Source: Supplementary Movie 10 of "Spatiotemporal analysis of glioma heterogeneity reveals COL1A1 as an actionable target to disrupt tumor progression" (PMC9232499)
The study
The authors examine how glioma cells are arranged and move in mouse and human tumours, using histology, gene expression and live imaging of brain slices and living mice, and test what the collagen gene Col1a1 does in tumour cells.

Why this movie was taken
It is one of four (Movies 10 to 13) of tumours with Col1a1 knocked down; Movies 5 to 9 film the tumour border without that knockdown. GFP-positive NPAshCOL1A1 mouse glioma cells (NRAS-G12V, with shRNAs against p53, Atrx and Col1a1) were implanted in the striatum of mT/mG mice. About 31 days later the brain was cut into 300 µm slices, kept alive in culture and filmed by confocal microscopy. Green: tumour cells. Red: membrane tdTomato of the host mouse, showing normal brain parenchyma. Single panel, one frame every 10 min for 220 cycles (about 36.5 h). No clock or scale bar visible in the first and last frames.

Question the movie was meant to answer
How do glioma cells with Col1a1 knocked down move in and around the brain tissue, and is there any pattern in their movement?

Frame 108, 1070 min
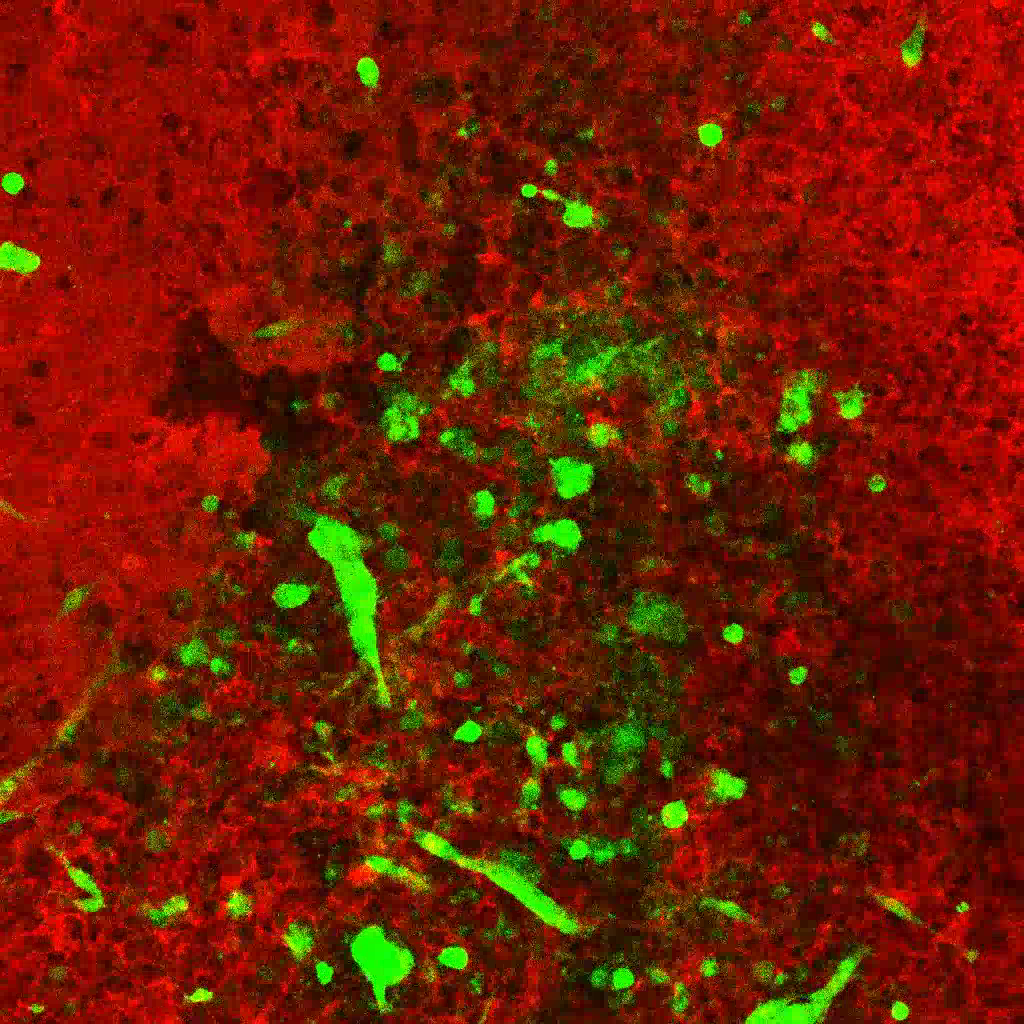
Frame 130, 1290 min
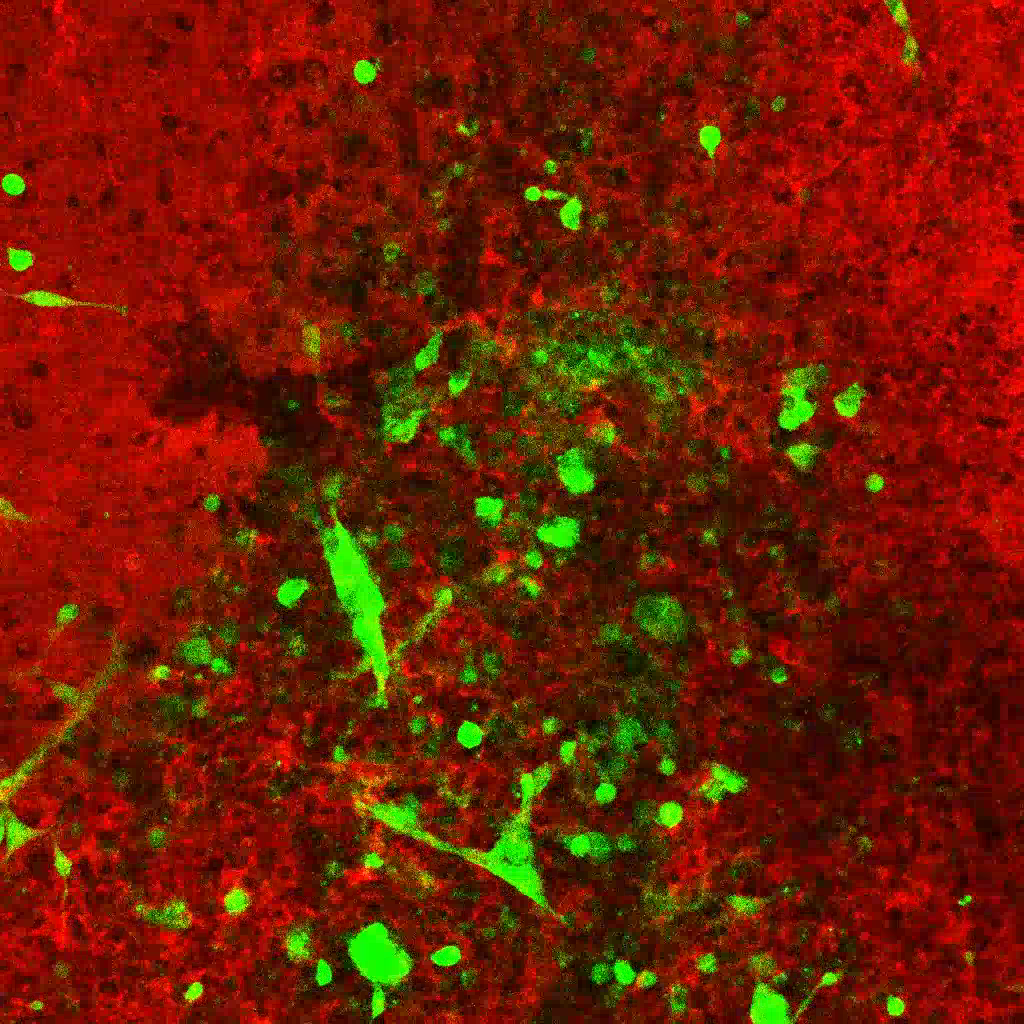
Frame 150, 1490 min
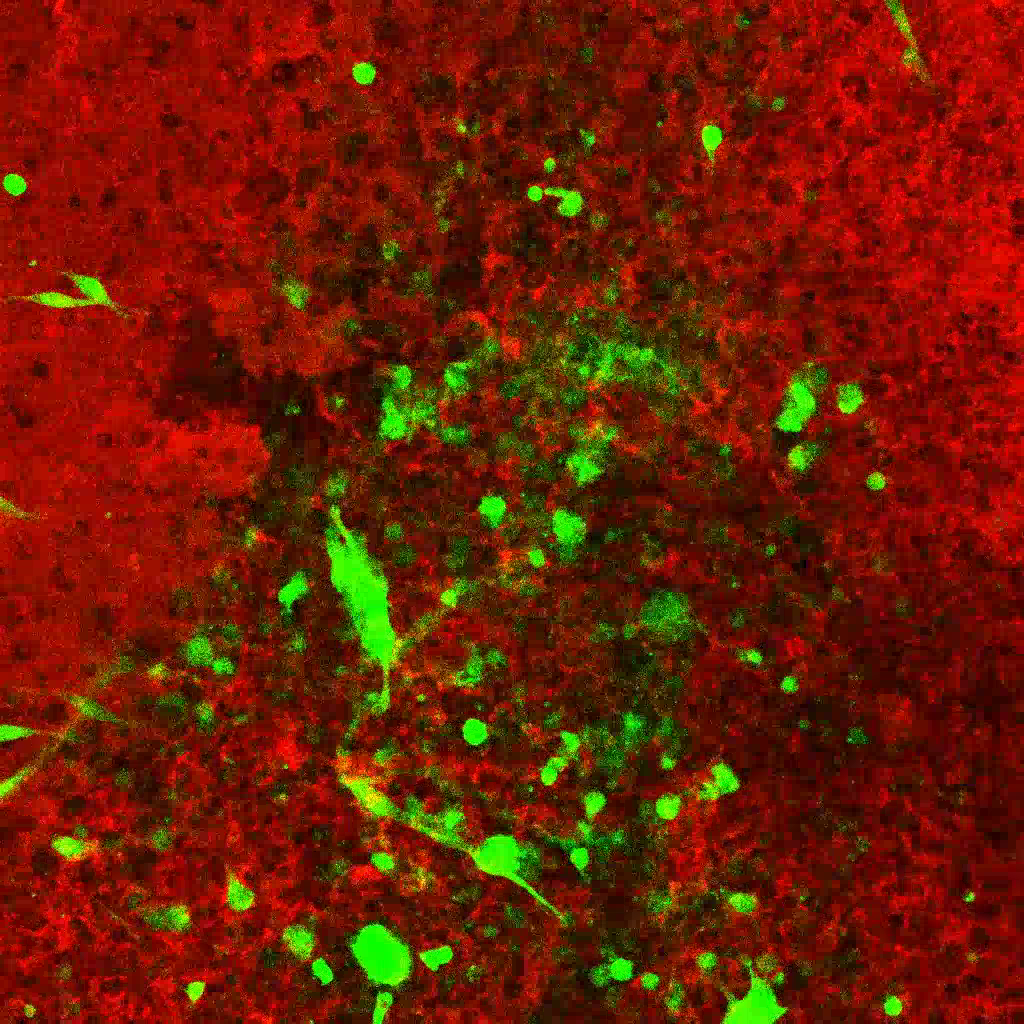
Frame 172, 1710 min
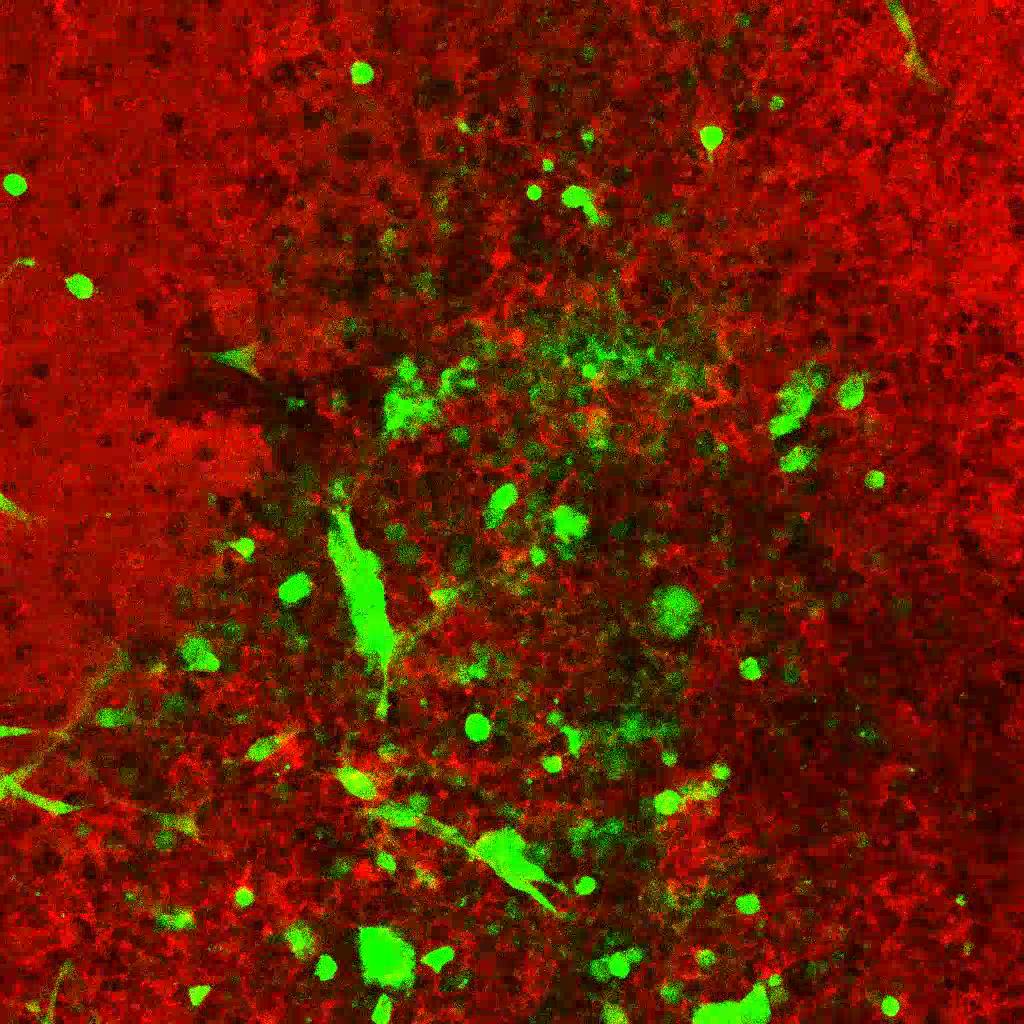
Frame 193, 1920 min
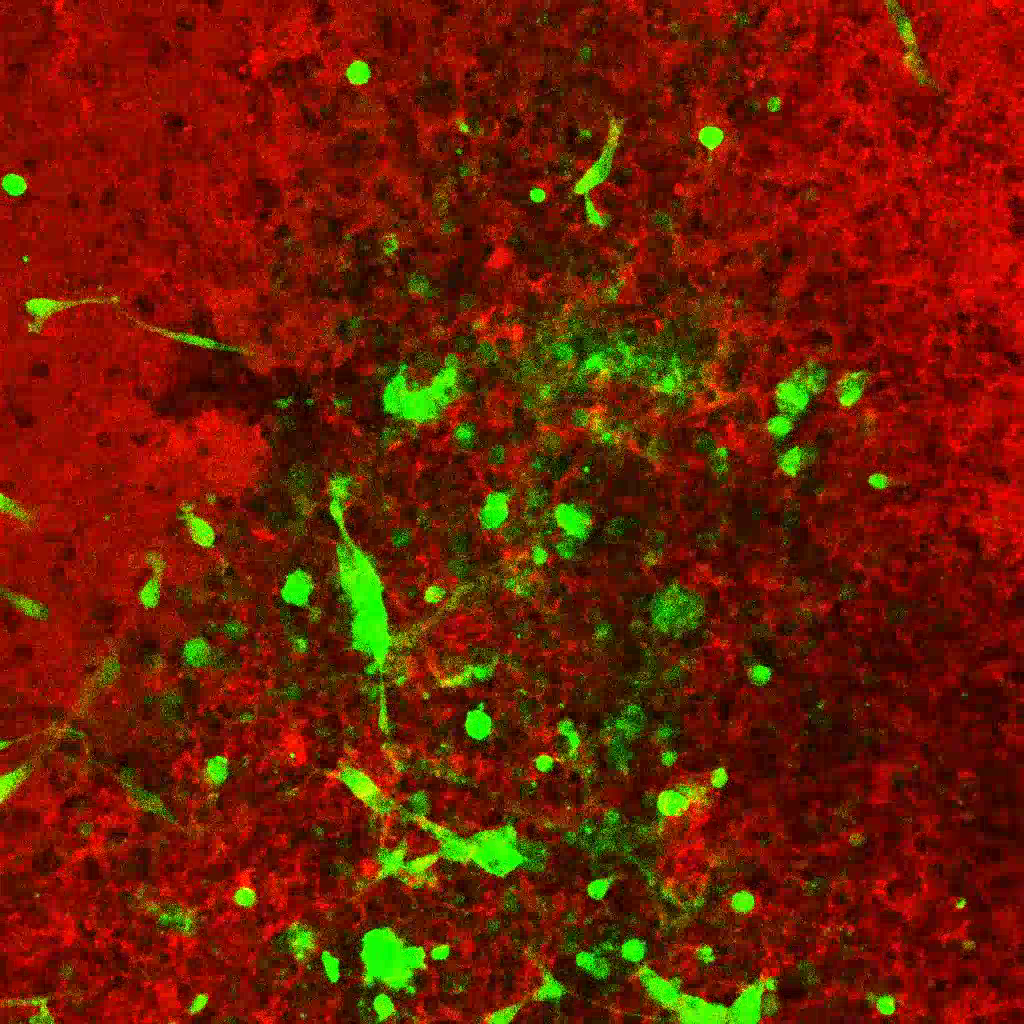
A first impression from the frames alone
Loose small cells gather into a compact bright clump while the rest of the field stays dispersed. Seen: small separate bodies lie here before about 1000 min. They form an open lobed or loop-like group by about 1310 to 1430 min, and a dense bright mass by about 2060 min that remains at 2190 min. The notes do not describe this. Inference: Col1a1-knockdown cells can still assemble stable contacts, which contrasts with the short-lived contacts of the chains. Proliferation, or cells rising into the plane, could also explain it.

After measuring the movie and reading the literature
Scattered glioma cells pull together into a clump
In one film of a cultured brain slice, three separate collagen-knockdown glioma bodies drew together over about 13 hours into one bright clump roughly 65 by 50 micrometres, which lasted the final 6.5 hours of filming; a similar clump in an overlapping film of the same slice later loosened again.

What cannot be tested comes first: with one optical plane, no nuclear or adhesion label, and control borders too dense to compare, neither cell number, nor adhesion, nor an effect of Col1a1 can be shown.

What is seen is a gathering. The paper describes these knockdown cells as invading alone and moving as random swarms. At about 950 minutes three bright bodies and one dim one lie apart beside the gap. Two of them, about 55 and 70 um from a lobed third, bridge to it and draw in. An open X at 1430-1650 minutes becomes a V by 1800 minutes and a mass about 65 by 50 um by 2050 minutes, still present at the end.

Of four bodies followed, three merge. The brightness valley fills from 14-20% of the peak to 85-100% by frame 182 and fully by frame 200; a distant pair never exceeds 38%. The fourth bridges to 63%, then leaves. Such mergers are rare: 6 of 132 neighbouring pairs end merged, and three of those six are this clump.

It is not simply three cells packing. Green in the box rises 62%, with clipping hiding more, against 6% elsewhere. Red sharpness there is steady, so a local focus shift is unlikely, but material probably joined from other depths. A rising deep clump could contribute.

The first reader's contrast with a dispersed field is wrong. A second mass forms lower down, and a third, at the bottom edge, is seen whole in Movie 13, where it compacts and then loosens. 'Stable contacts' is too strong.

Movies 10, 11 and 13 are overlapping, simultaneous tiles of one slice, so there is no independent repeat. Movie 12 shows no lasting compact mass; its 10 of 212 scored pairs lie partly in a dense cloud and are unchecked.

The source paper does not report the event in the passages searched or in Figs 8 and S30-S33. Its own pooled statistic for this field (Fig S31H) shows near-zero velocity correlation between closest neighbours, so clumping is not the average behaviour. Figure and movie numbers appear shuffled.

Clustering is known: NPA cells cluster densely without laminin, and tumour cells, including a glioblastoma-derived line, coalesce in Matrigel by reaching and contracting. What remains is one followed case in brain tissue. The next test is z-stacks with nuclear and cadherin labels at sparse borders of several control and knockdown slices.

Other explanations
(1) A pre-existing deep clump moving up into focus, about 0.15. For: +62% green; a dim body brightens centrally; red texture in the box ends at the low end of the tiles. Against: A, B and C were already in plane and followed sideways into the mass; red sharpness is steady. It may contribute, and only a z-stack would exclude it.
(2) Proliferation or swelling of C, about 0.08. For: C is lobed early and signal rises. Against: A and B join from 55-70 um away. Divisions cannot be counted without resolved nuclei.
(3) Cells overlapping at different depths without adhesion, or uptake or debris clumping, about 0.06. For: one plane; rounded bodies are common. Against: the group compacts and moves as one unit after f182. No death or macrophage marker was imaged.
(4) Drift, splice or display artefact, below 0.01: small drift, smooth frame differences, and D separated during the same frames.

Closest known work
Nearest, opened: PMC11095212 (passages; same laboratory). NPA glioma cells without laminin fail to form oncostreams over 45 h and 'clustered densely'. Same: NPA cells clustering when matrix support for streams is missing. Different: culture dish, laminin, no Col1a1 knockdown, no tracked merger.
Opened: PMC4366230 (passages). Tumorigenic cells, including U87 glioblastoma-derived cells, coalesce in 3D Matrigel; probe and facilitator cells extend, touch and contract, pulling aggregates together over hours. Different: Matrigel, human lines, weeks of culture.
Abstracts only: PMC5338862 (melanoma coalescence, blocked by anti-CD44); PMC8074759 (protrusions in lung cancer cell clustering); PMC6503361 (glioma stem cells in slices; clustering not mentioned).
What is left as new: one followed three-body merger, inside brain tissue, in a knockdown described as moving as isolated cells.

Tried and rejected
A fixed box at (360-470, 420-510) lost the clump as it moved up. A drift or splice artefact was rejected; no local focus jump found. 'The only clump in the field' was rejected. D as a participant was rejected. Movies 11 and 13 as independent replicates were rejected. 'Clumping is common' was rejected: 6 of 132 pairs, 3 of them this one clump. The raw Movie 12 count of 10 of 212 is not used as a repeat, because many entries lie in the dense cloud and were not checked. Comparison with control Movies 5 and 7 was abandoned: packed cells make both detectors meaningless. The bright body in Movie 5 looks like one emerging cell.

